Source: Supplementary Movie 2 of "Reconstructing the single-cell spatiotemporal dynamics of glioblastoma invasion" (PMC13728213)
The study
The authors implant patient-derived human glioblastoma cells in the brains of immunodeficient mice, let tumours grow, cut 300 µm living brain slices, and film them for days to track and classify individual invading tumour cells.

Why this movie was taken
It is part of the basic description of how single tumour cells look and move at the tumour periphery; no drug treatment is mentioned for it. Tumour cells express GFP (green). Tomato lectin-DyLight 594 (red) labels blood vessels and also microglia/macrophages. The file opens with a title card showing a whole slice, then should show six labelled clips in turn, each a small region. Clip C is a classical-subtype tumour; F is probably the classical model U3180MG; the models in the other clips are not certain. A blue line, seen in F, is probably the tracked cell's path. Confocal projections, 10X objective, frames no more than 2 h apart; elapsed hours are printed at least in F. Scale not given.

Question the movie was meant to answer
What shapes do individual tumour cells have, how do they move relative to vessels, and do shape or route stay the same over time?

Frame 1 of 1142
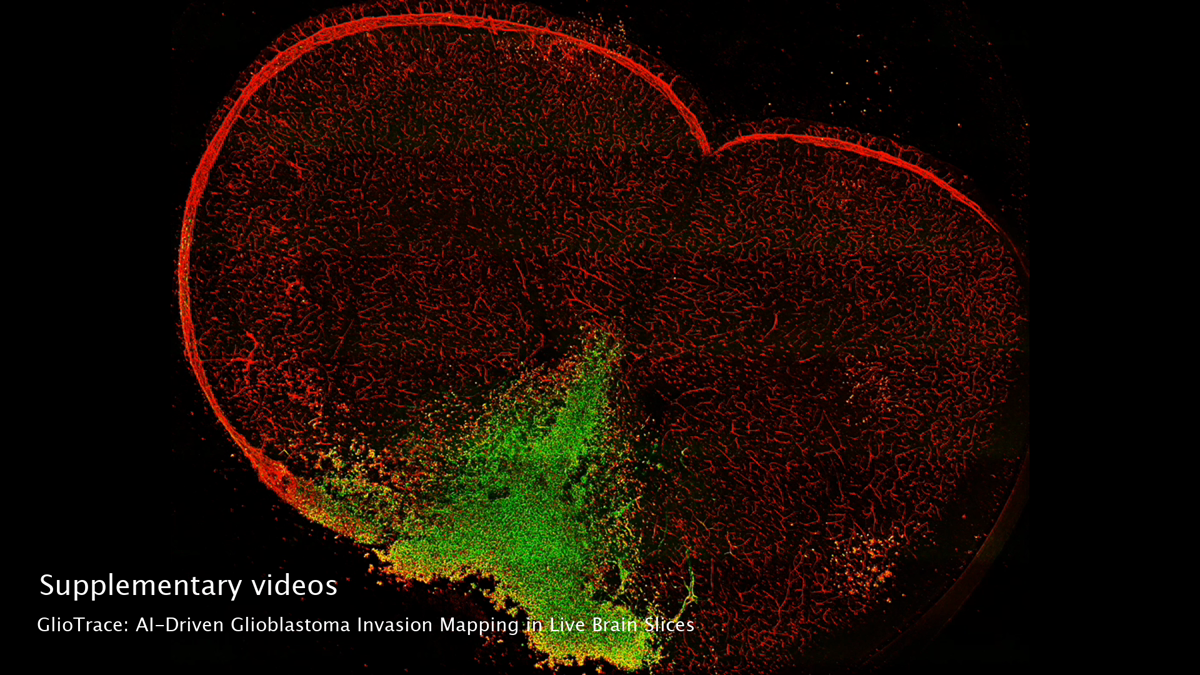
Human glioblastoma cells have colonised a living slice of mouse brain, where they share the tissue with the host's vessels, microglia and macrophages. In glioblastoma generally, cells leave the main tumour singly, extending thin processes and pulling the cell body after them, either through the neuropil or along vessels and white-matter tracts. Vessel walls offer a continuous surface to grip, but a slice has no blood flow, so here they act mainly as scaffold and a source of local signals.

In this overview the GFP-expressing tumour forms a dense mass deep in one hemisphere, tapering toward the midline and reaching the slice's lower edge. Its border breaks up into scattered cells, consistent with infiltration rather than a smooth pushing front. Lectin marks a fine capillary network through both hemispheres and a strong band along the outer surface, probably the pia and its vessels. Lectin-positive specks cluster near the tumour and in a patch of the opposite hemisphere; some could be microglia or macrophages, and overlap with GFP at the cut edge could be phagocytes, damaged cells or stacked signal.

A single title image shows no movement. The clips will test whether individual peripheral cells keep one shape and one route, on or off vessels.

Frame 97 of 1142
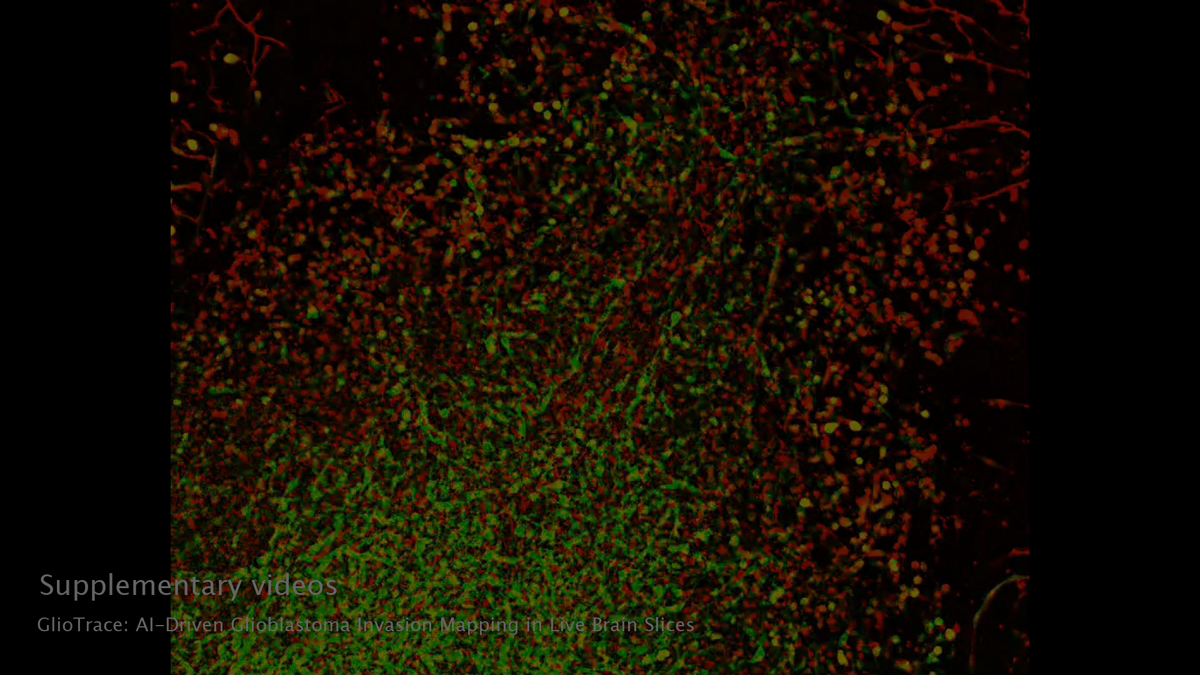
The tumour margin resolves into a mixed tissue: elongated GFP-positive glioblastoma cells lie among many rounded, lectin-positive bodies the size of cells. These are probably microglia or macrophages, which strengthens the earlier suggestion. Glioblastomas generally recruit such cells, and their secreted proteases and growth factors can aid invasion, but slicing injury also activates and rounds them. Some carry both signals, which could mean engulfed tumour material, dying cells or overlap in the projection.

In the tapering tip, spindle-shaped tumour cells line up in loose streams, as expected if they share a track or guide each other. Just outside the border, a few branching vessels carry GFP signal along their walls, consistent with tumour cells using them as a path. Continuous capillaries are clear in the surrounding brain but hard to trace within the tumour, through displacement, loss or masking by the crowded cells.

The view enlarges steadily and then fades, so apparent border changes cannot be read as invasion.

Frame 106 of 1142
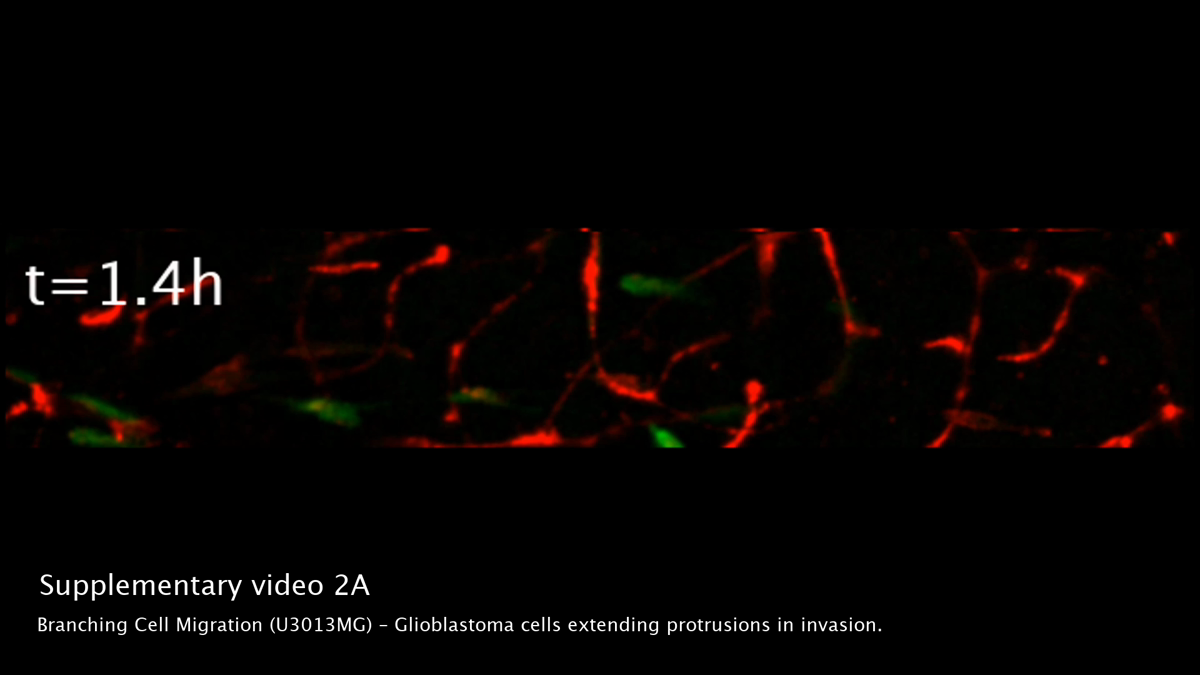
Single U3013MG glioblastoma cells now appear well spread out in brain whose capillary network still looks largely intact, unlike the crowded margin seen before. The caption calls their behaviour branching migration. In other work, such cells use thin processes to probe the neuropil, keep the branch that finds grip, and pull the nucleus through tight spaces with actomyosin force.

At 1.4 h, several GFP-positive cells are elongated, with a plump body tapering into a faint process, but few show a clear fork yet. Most lie roughly parallel to one another and across many of the capillaries, so their bodies do not simply follow vessel walls. Some touch or cross a vessel, though the projection could stack cells at different depths. A dimmer lectin-positive cell with tapering processes is probably a microglial cell or macrophage, less rounded than those at the margin.

This is a new field and clip, and no cell has moved yet, so shape alone cannot tell us which end leads.

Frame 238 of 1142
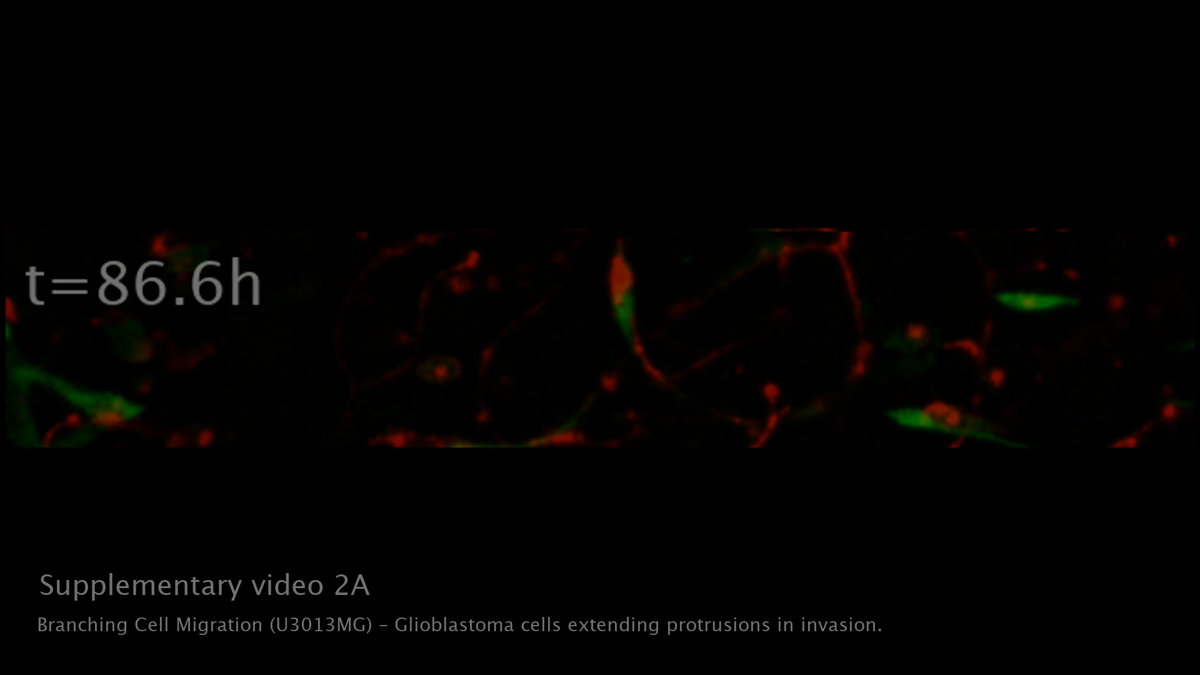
A U3013MG cell invades by forking its front again and again, then breaks down abruptly. It lingers against a lectin-positive structure until about 23 h, doubling back there while a forked process reaches ahead. From 24 to about 45 h it runs fast and almost straight through the neuropil, crossing capillaries rather than following them. Prongs fork ahead of the body at 24.1, 32.7 and 41.2 h; by 48.3 h one long process leads. The processes go first and the body follows, probably pulled by actomyosin once one branch has grip.

Progress slows after 50 h and the body rounds up by 62.5 h. At 65.3 h its process breaks into beads, and from 63.9 to 66.7 h about two thirds of its GFP is lost, while a forked neighbour stays as bright. Cell death with membrane rupture fits this far better than division or slow depth drift. A lectin-positive spot that rode with the body stays behind, and the track hops to a dim neighbour before it ends. Nothing shown reveals the cause.

That neighbour forks beside a lectin-positive body, and another cell lies stretched along a capillary, so vessel use differs within one tumour. Several capillaries are fainter and more broken by 80.9 h. The final dimming is a clip fade.

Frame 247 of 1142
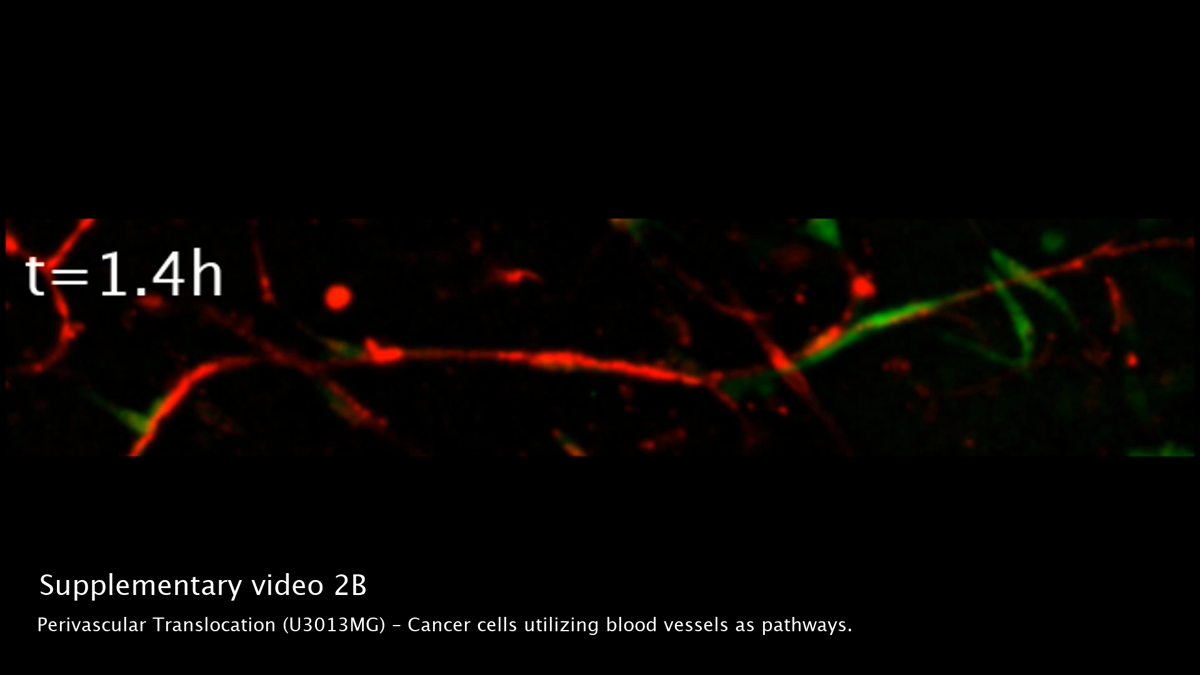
U3013MG cells, the same tumour line that crossed capillaries in the last clip, here meet a long, continuous vessel, so any difference in route would have to come from local surroundings or cell state rather than the line itself. One GFP-positive cell is drawn out thin along the vessel and bends with it just past a junction, as expected if it grips the wall along its length. In other work, glioma cells on vessels squeeze between endothelium and astrocyte endfeet, holding laminin-rich basement membrane through integrins; neither endfeet nor matrix is labelled here.

Not every cell is aligned. Beside that cell, others extend angled, forked processes across the vessel, and another meets the wall at a plump end with a faint process trailing into the neuropil, perhaps arriving or leaving. Some contacts could be overlap in depth.

This is a new field at 1.4 h, with no movement yet: alignment shows position on the vessel, while travel along it, and its direction, remain to be seen.

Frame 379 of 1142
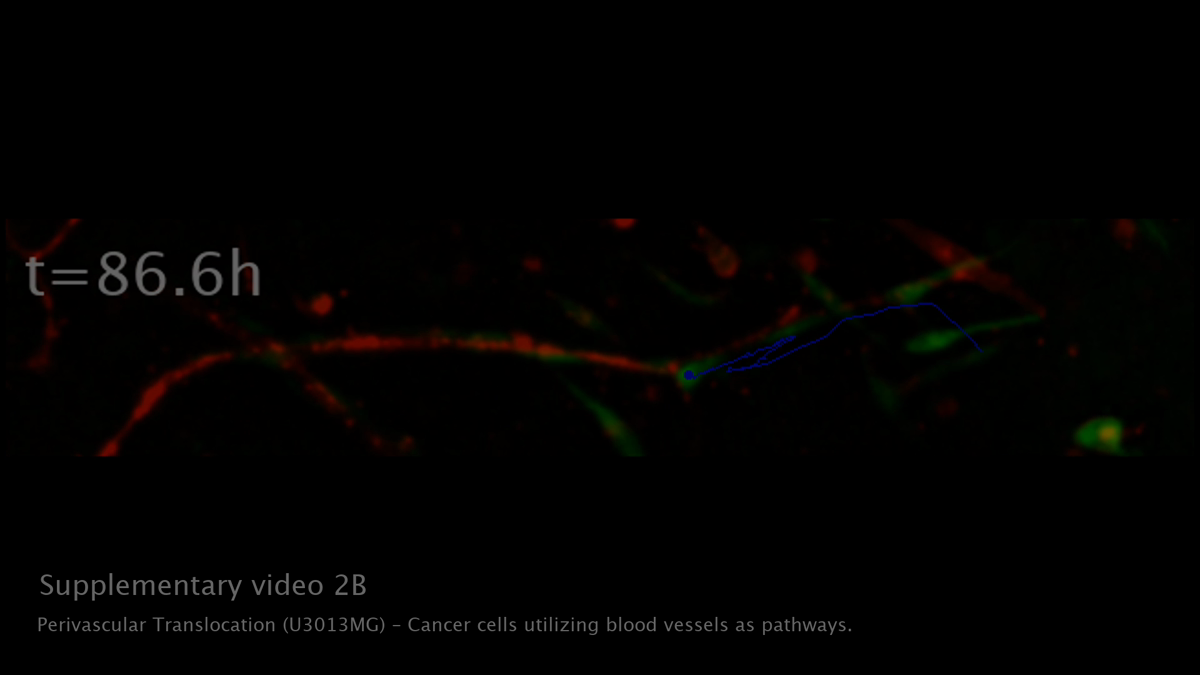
A U3013MG cell switches from a fine side branch to the main vessel: it follows a faint lectin-positive branch to the wall, turns there by 22.7 h, and then travels along the larger vessel. So even the stretch that looks like neuropil was probably guided. It is stretched thin along the wall by 32.7 h and nears the junction at about 38 h. It then backs up along the same wall from about 40 to 55 h, goes forward again, and by 79.5 h sits compactly at the branch point, barely moving by 86.6 h. So the wall confines its path without fixing direction, probably because traction can shift between its two ends. At the junction it may be probing which branch to take, though rounding before division or failing health is possible. The later gap between track and vessel comes from a slow shift of the whole tissue, which is too small to explain the reversal.

The cell aligned at 1.4 h had left that stretch by 17.0 h, and GFP then appears further along, so several cells probably share the vessel. Others cross the wall without following it, and one club-shaped cell reaches it by a thin process at 63.9 h. Vessel preference is thus neither fixed by the line nor permanent for a cell.

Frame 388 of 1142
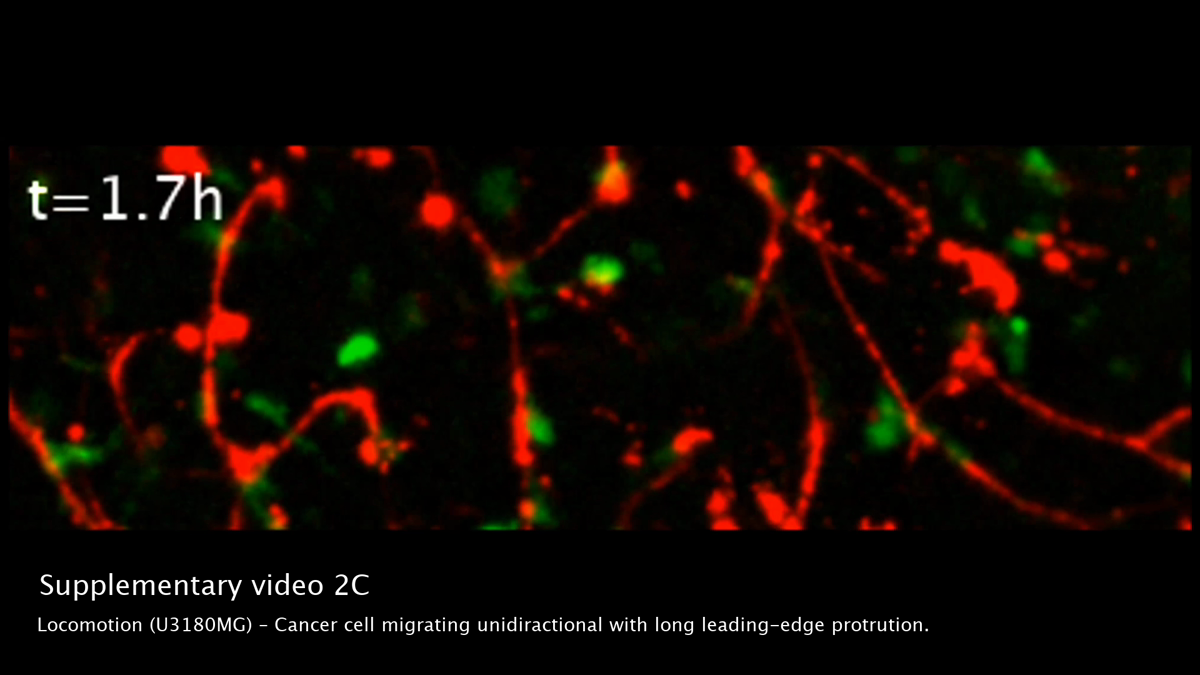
U3180MG glioblastoma cells, a classical-subtype line, start this clip mostly compact, whereas U3013MG cells were already drawn out at a similar time. The caption announces one-way locomotion with a long leading protrusion, but at 1.7 h the brightest GFP-positive cell is a short, plump oval lying free in the neuropil between capillaries, with no long process yet. It may not have polarised, it may have retracted its processes after slicing, or they may be too thin to see. In other work, directed migration of this kind depends on keeping one dominant process instead of repeatedly choosing among branches.

Other tumour cells sit against capillary walls and junctions, so both routes are within reach. Rounded lectin-positive bodies, probably microglia or macrophages, are numerous, several of them on vessels, and one compact cell carries both signals, through uptake or overlap.

Between 0.8 and 1.7 h no cell body clearly moves; a dimmer cell near a junction may show a faint process, too slight to call extension.

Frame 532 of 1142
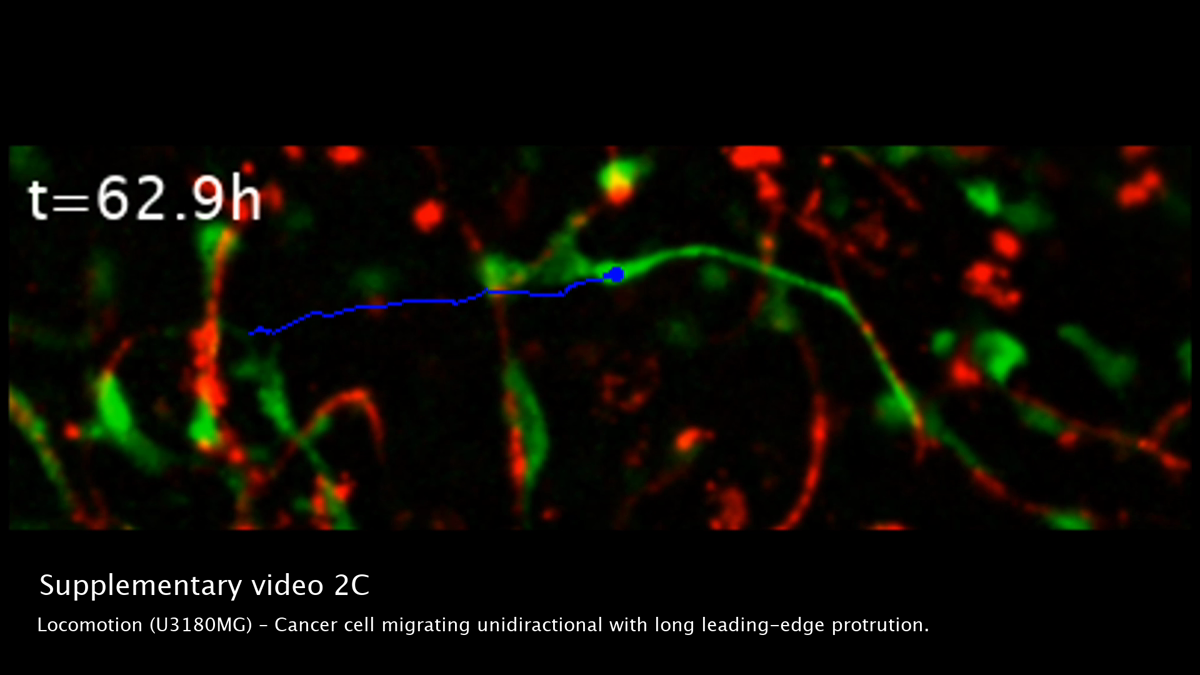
A U3180MG cell sends one dominant process ahead and brings its body up afterwards, without the repeated forking seen in U3013MG. By 11.9 h a thin process from the tracked cell reaches more than halfway across the neuropil toward the middle capillary, and it meets the wall only by about 23 h. The bright GFP beyond that capillary belongs, most likely, to a second tumour cell there from the start, whose far end draws back to the capillary between about 27 and 35 h. The tracked body hardly moves until about 25 h, advances steadily from 27 to 45 h, crosses the middle capillary near its branch point at 40 to 45 h, then slows without reversing.

Its own process appears beyond that capillary from about 34 h, well before the body gets there. It reaches a distant capillary by 43 h and bends along the wall toward another tumour cell already sitting on it. Probably the tip anchors first and actomyosin then draws the nucleus forward. Where the two cells overlap, contact and stacked depth cannot be told apart.

The bright oval I singled out earlier is not the tracked cell; it moves separately toward a curved capillary by 22.1 h. Neighbouring cells also elongate, some along vessels, so the compact start was not a fixed shape.

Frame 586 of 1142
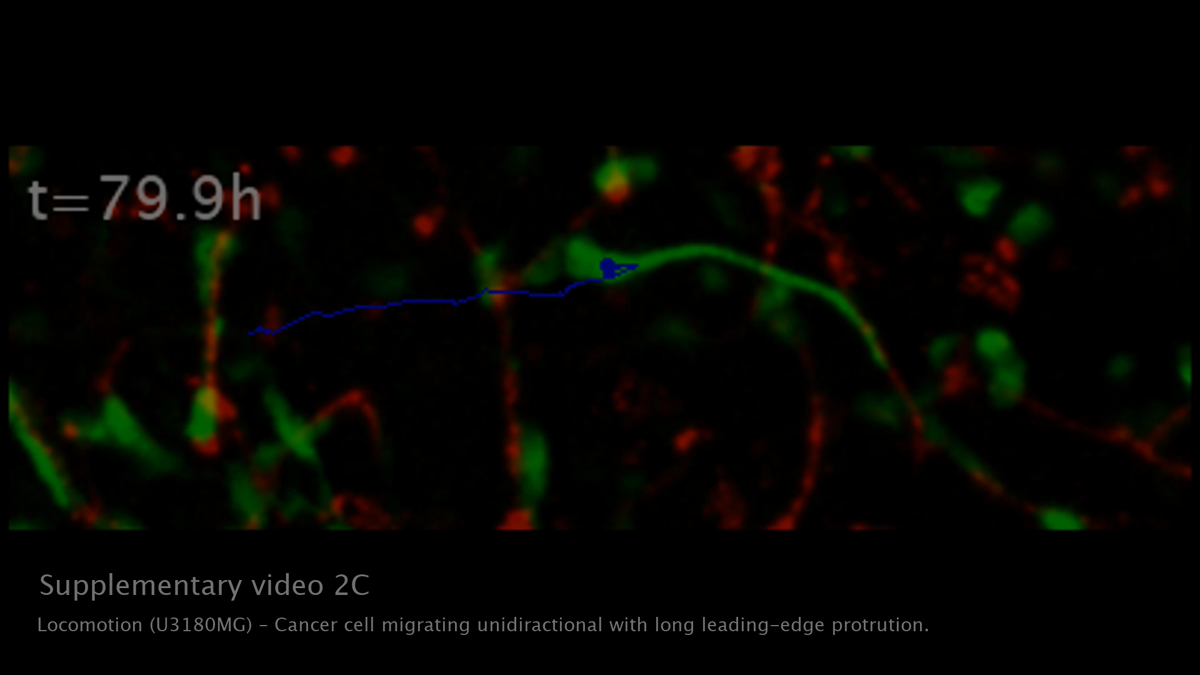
The U3180MG cell parks its body but keeps its long process extended, so holding a leading process is not enough to drive it forward. After a small advance near 66 h, the track only jitters and drifts slightly back by 78–80 h, which adds a small reversal to the one-way run I described. Its link back to the middle capillary parts at about 64 h, probably because the rear has been drawn in. The second tumour cell, left on that capillary, then stretches along a side branch and meets the tracked cell's rear by about 76 h, so some of the later plumpness may be overlap. Anchorage may persist while actomyosin traction pauses, or the cell may be losing health.

Around it, shape is fluid. Near the left capillary a tumour cell rounds into a sphere from about 64 to 69 h and is elongated again by 74.0 h; mitotic rounding could do this, but no clear daughter pair appears. A cell on the middle capillary shortens. Lectin-positive bodies, probably phagocytes, shift along the left capillary and gather around a compact tumour cell, where the signals partly overlap, through contact, uptake or depth. The last dimming is a clip fade.

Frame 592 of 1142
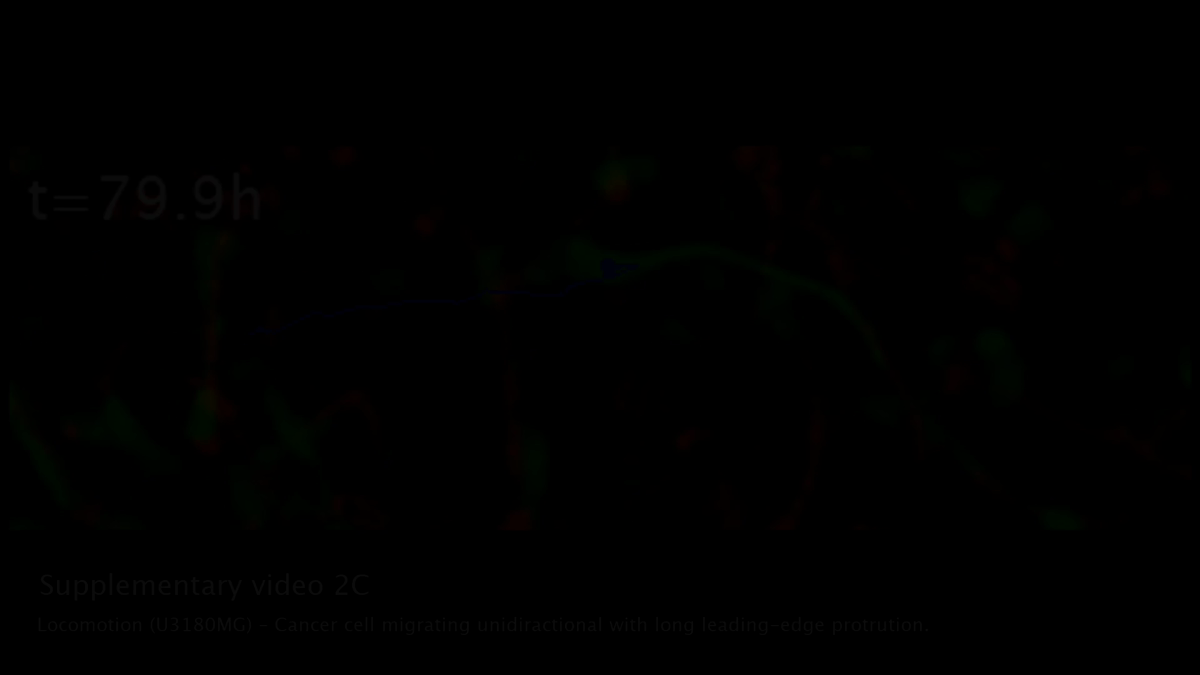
The tissue does not advance in this interval: the clock stays at 79.9 h, and GFP, lectin and the printed text all dim together as the clip fades, so this is neither cell death nor loss of vessels.

The U3180MG cell is therefore last seen in a paused but still polarised state, with a plump body past the middle capillary and one unbranched process reaching the distant vessel. Whether it would have resumed, turned or died is unknown. Beyond the point where that process joins the capillary wall, the GFP becomes patchy and leads to another plump body farther along, so some of the signal I read as the process following the vessel could belong to a second cell. The track ends slightly ahead of the thickest part of the body, at the base of the process, so its small late reversal may partly reflect where the cell was marked rather than true backward movement.

